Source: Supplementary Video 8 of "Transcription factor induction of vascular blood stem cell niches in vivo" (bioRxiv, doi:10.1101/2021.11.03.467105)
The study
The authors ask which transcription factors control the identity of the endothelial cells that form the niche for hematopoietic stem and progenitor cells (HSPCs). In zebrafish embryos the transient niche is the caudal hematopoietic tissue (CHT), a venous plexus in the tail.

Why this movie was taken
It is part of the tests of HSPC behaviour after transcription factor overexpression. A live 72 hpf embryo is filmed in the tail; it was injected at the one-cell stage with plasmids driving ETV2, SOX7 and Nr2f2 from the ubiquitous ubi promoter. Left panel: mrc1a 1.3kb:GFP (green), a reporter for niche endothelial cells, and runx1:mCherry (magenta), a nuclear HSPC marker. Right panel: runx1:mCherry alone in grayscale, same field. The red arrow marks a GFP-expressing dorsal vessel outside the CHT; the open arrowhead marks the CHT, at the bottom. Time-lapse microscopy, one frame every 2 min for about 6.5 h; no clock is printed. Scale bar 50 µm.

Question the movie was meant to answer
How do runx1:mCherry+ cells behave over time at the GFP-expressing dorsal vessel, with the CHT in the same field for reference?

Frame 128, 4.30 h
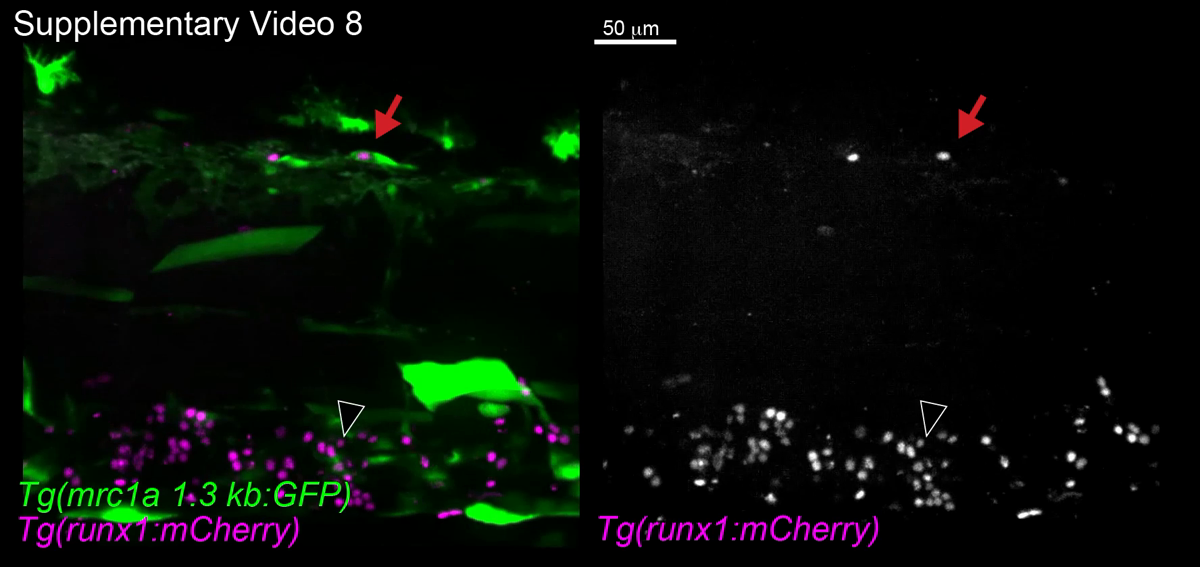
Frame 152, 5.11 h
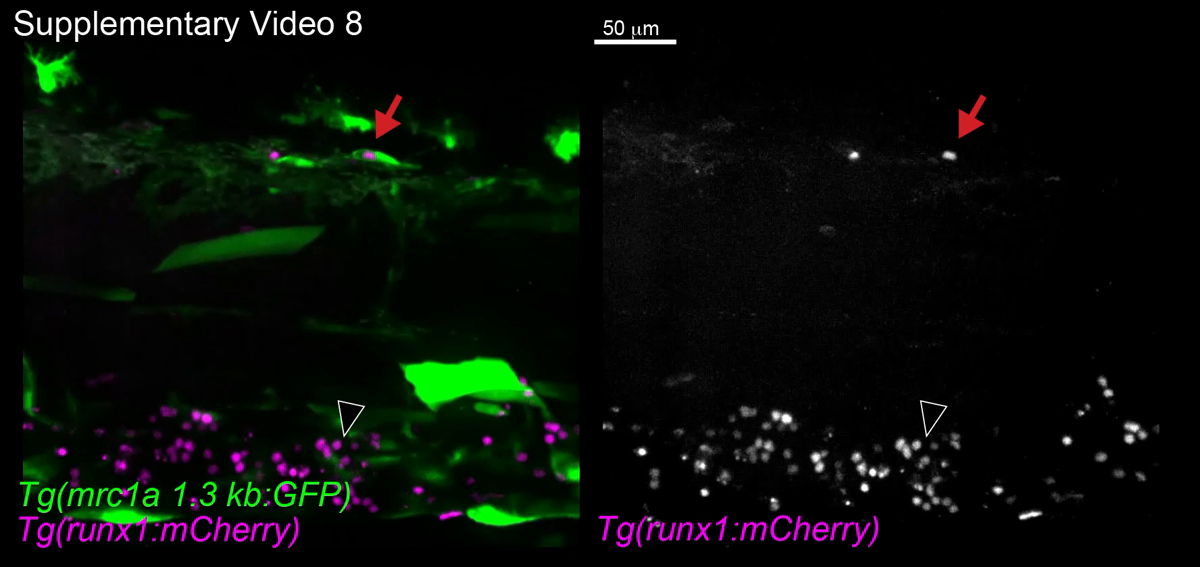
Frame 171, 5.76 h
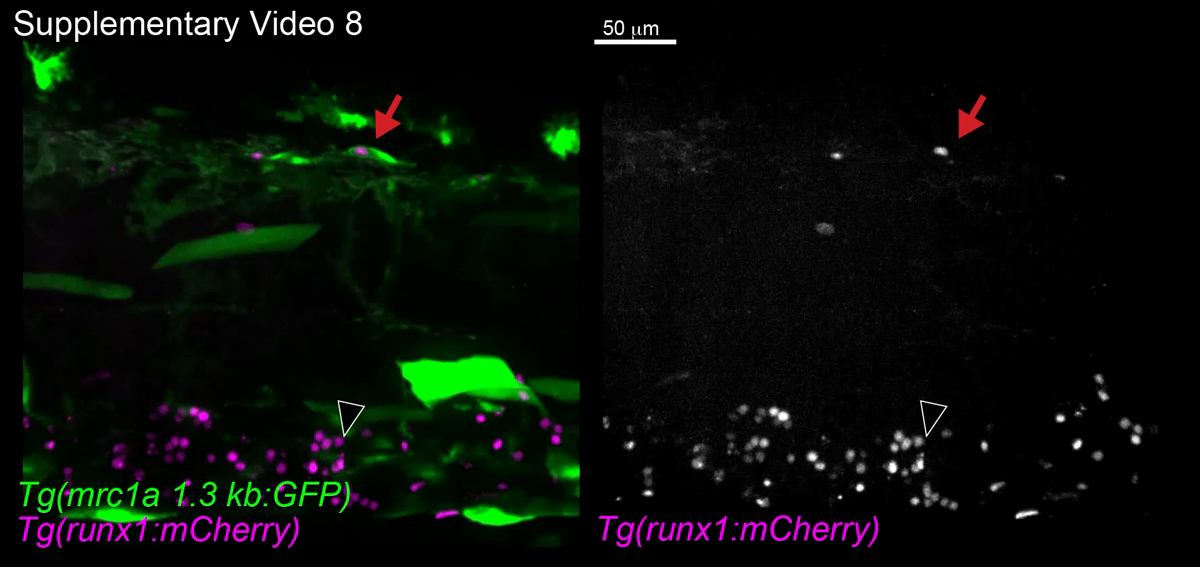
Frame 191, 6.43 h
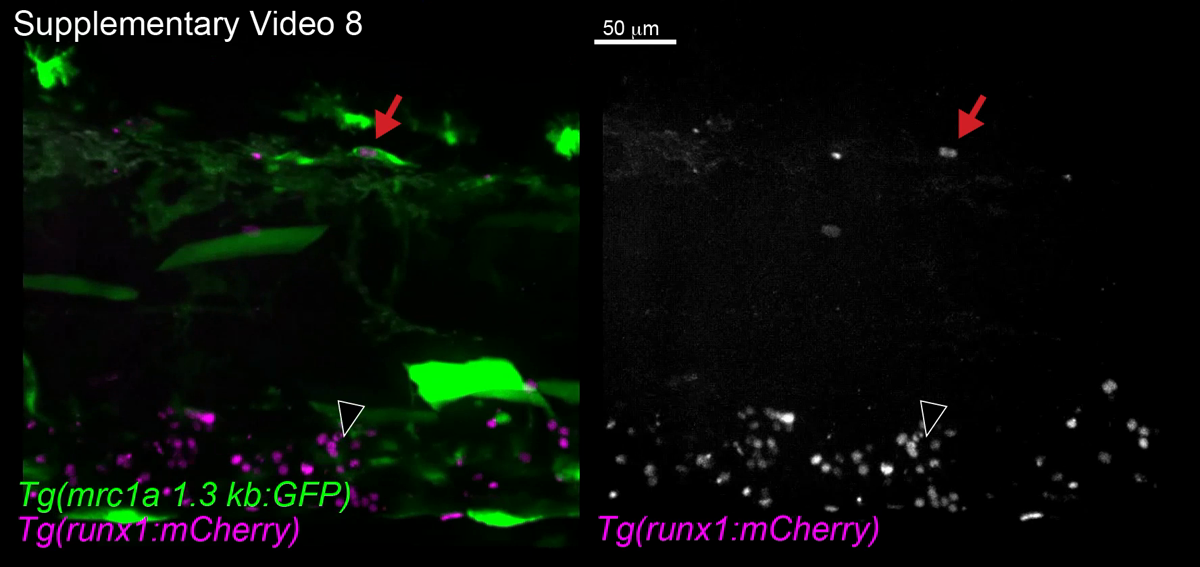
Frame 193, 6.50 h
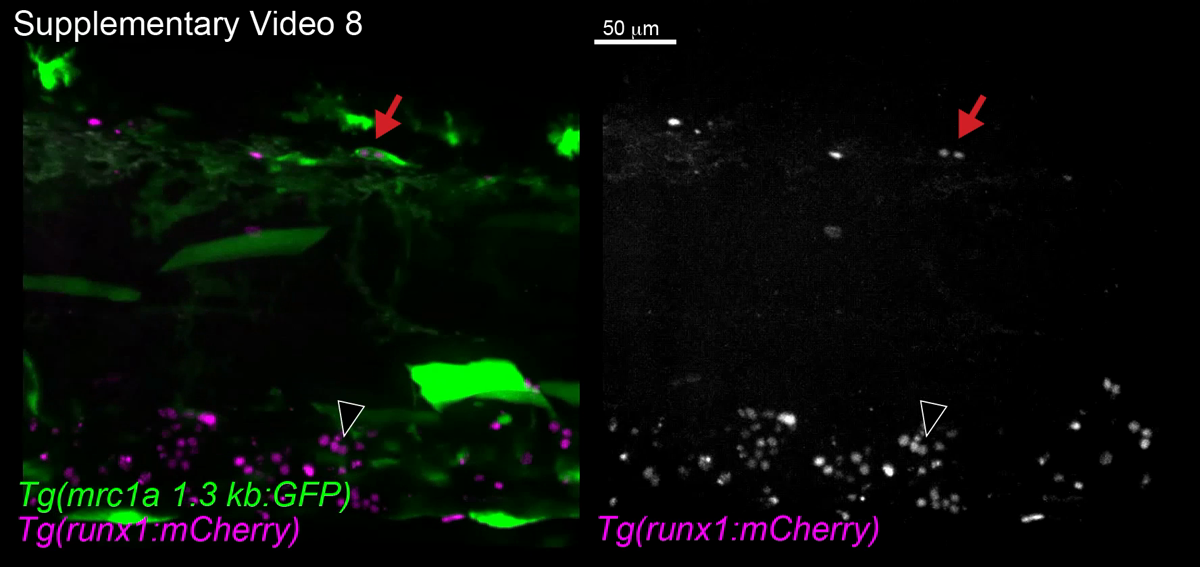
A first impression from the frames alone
A long-retained HSPC very probably divides inside the ectopic GFP+ vessel. Seen: after about 5.4 h at the site the nucleus broadens and dims at about 6.16 h, forms two touching lobes by 6.43 h, and is two smaller nuclei about 9 µm apart at 6.50 h, within the same GFP outline. Established: HSPCs divide in the normal CHT. Inference: the dorsal site permits proliferation, not just trapping. Both daughters are still there at the end, but the movie stops before their fate is known.

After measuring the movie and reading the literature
Blood stem cell divides in an artificial niche
One blood stem cell that had settled for about five hours in an artificially induced niche-like vessel splits into two cells at the end of the movie, an event the authors themselves show and label as a division.

What could not be tested comes first: there is no z-stack, only two frames follow the split, and Video 9 gave no clean repeat. Within those limits, the one long-retained blood stem cell at the arrow (1 of 1) almost certainly divides. The authors report the same event.

A bright runx1:mCherry nucleus appears at frame 32 and settles in the vessel. It is the only large body there in 159 of 159 frames, always near single-nucleus size (92-127 px). At frame 183, after about five hours, its peak falls by 72 grey levels (usual step SD 10) and its area grows 19%. Two measurements are less favourable. Its 17% loss of integrated signal is matched by a 16% loss in the neighbouring nucleus on the same step, so only the peak drop and the widening are specific. Total signal also drops further at the last frame. The body is bilobed at frame 191 and double at 192. At 193 the two nuclei measure 56 and 50 px with near-equal intensity, 9 µm apart inside the same green outline.

As a positive control, I applied the same dim-and-widen rule to the normal niche below. It gave one hit in 3,191 windows, and that nucleus visibly splits in two within about four frames. The rival, two overlapping cells parting, does occur in Video 9: a body nearly twice single size resolves into two single-sized nuclei. Here a single-sized nucleus gives two halves. Spread of the nuclear-targeted reporter at envelope breakdown would explain the dim phase, but that is inference.

The source shows it plainly. Fig. 4c presents this cell at 06:20 and 06:24, which are frames 191 and 193, with both daughters arrowed and the legend calling it a division. The text reports 6 divisions in 10 injected embryos and 1 in 10 controls, and Extended Data Fig. 10b marks them in red.

The wider inference must stay narrow. The site permitted one division; whether it promotes division is untested. Reading the plotted residency times by eye gives roughly 6 divisions in 133 HSPC-hours against 1 in 33. If rates were equal, 5.6 of the 7 would be expected in the injected group (P = 0.58). Longer residence alone could explain the excess, though seven events cannot settle it. The finding is real, correctly read as a division, and already in the paper.

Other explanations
(a) Two overlapping HSPCs parting, about 2%. This does occur in Video 9: a body of 155-190 px and 28,000-35,000 units, near twice a single nucleus, resolves into bodies of 108 and 90 px. In Video 8 the body has single-nucleus size in 159 of 159 frames and its products are half-sized. No z-stack to exclude it fully.
(b) Death with fragmentation, about 1%: the falling signal at 192-193 fits it, but two equal compact bodies and no debris do not. Follow-up is two frames.
(c) Focus, bleaching or display change, under 1%: the neighbour loses a similar intensity fraction (-16%) on the same step, which fits this, but it does not widen or lose peak, and no such change makes two bodies.
(d) Division of an endothelial nucleus, under 1%: the cell first appears at frame 32 and moves in; Fig. 4c also shows arrival.

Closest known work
Nearest, opened: the source preprint 10.1101/2021.11.03.467105. Same cell, same frames, same conclusion; nothing is left as new for the finding itself. Published version (Dev. Cell 2023, 58:1037) seen only as a reference in a check.
PMC9391045, opened (passages): HSPCs lodge in endothelial pockets in larval kidney marrow as in CHT, with low proliferation; endogenous niche, not induced.
PMC13370947, opened (passages): later stab2 work by Hagedorn's group, citing the niche signature.
PMC4346256 (Tamplin 2015): tried, not in the open collection, so division in the normal CHT rests on the source's statement 'similar to HSPCs in the endogenous CHT' and on the one CHT division I measured.
PMC9524573, abstract only: macrophage contact often followed by HSPC division. PMC3708712, abstract only: Etv2 alone turns muscle into vessels.

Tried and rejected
Overlap of two cells: rejected for Video 8 by size and single-body count. Intensity loss as a sign specific to this cell: dropped, because the neighbour lost 16% on the same step. Strict conservation of nuclear content: not met at frame 193. Clean repeat in Video 9: not found. Higher division rate at the ectopic site: not shown by the plotted data. Two searches for the published version and Tamplin 2015 found neither.

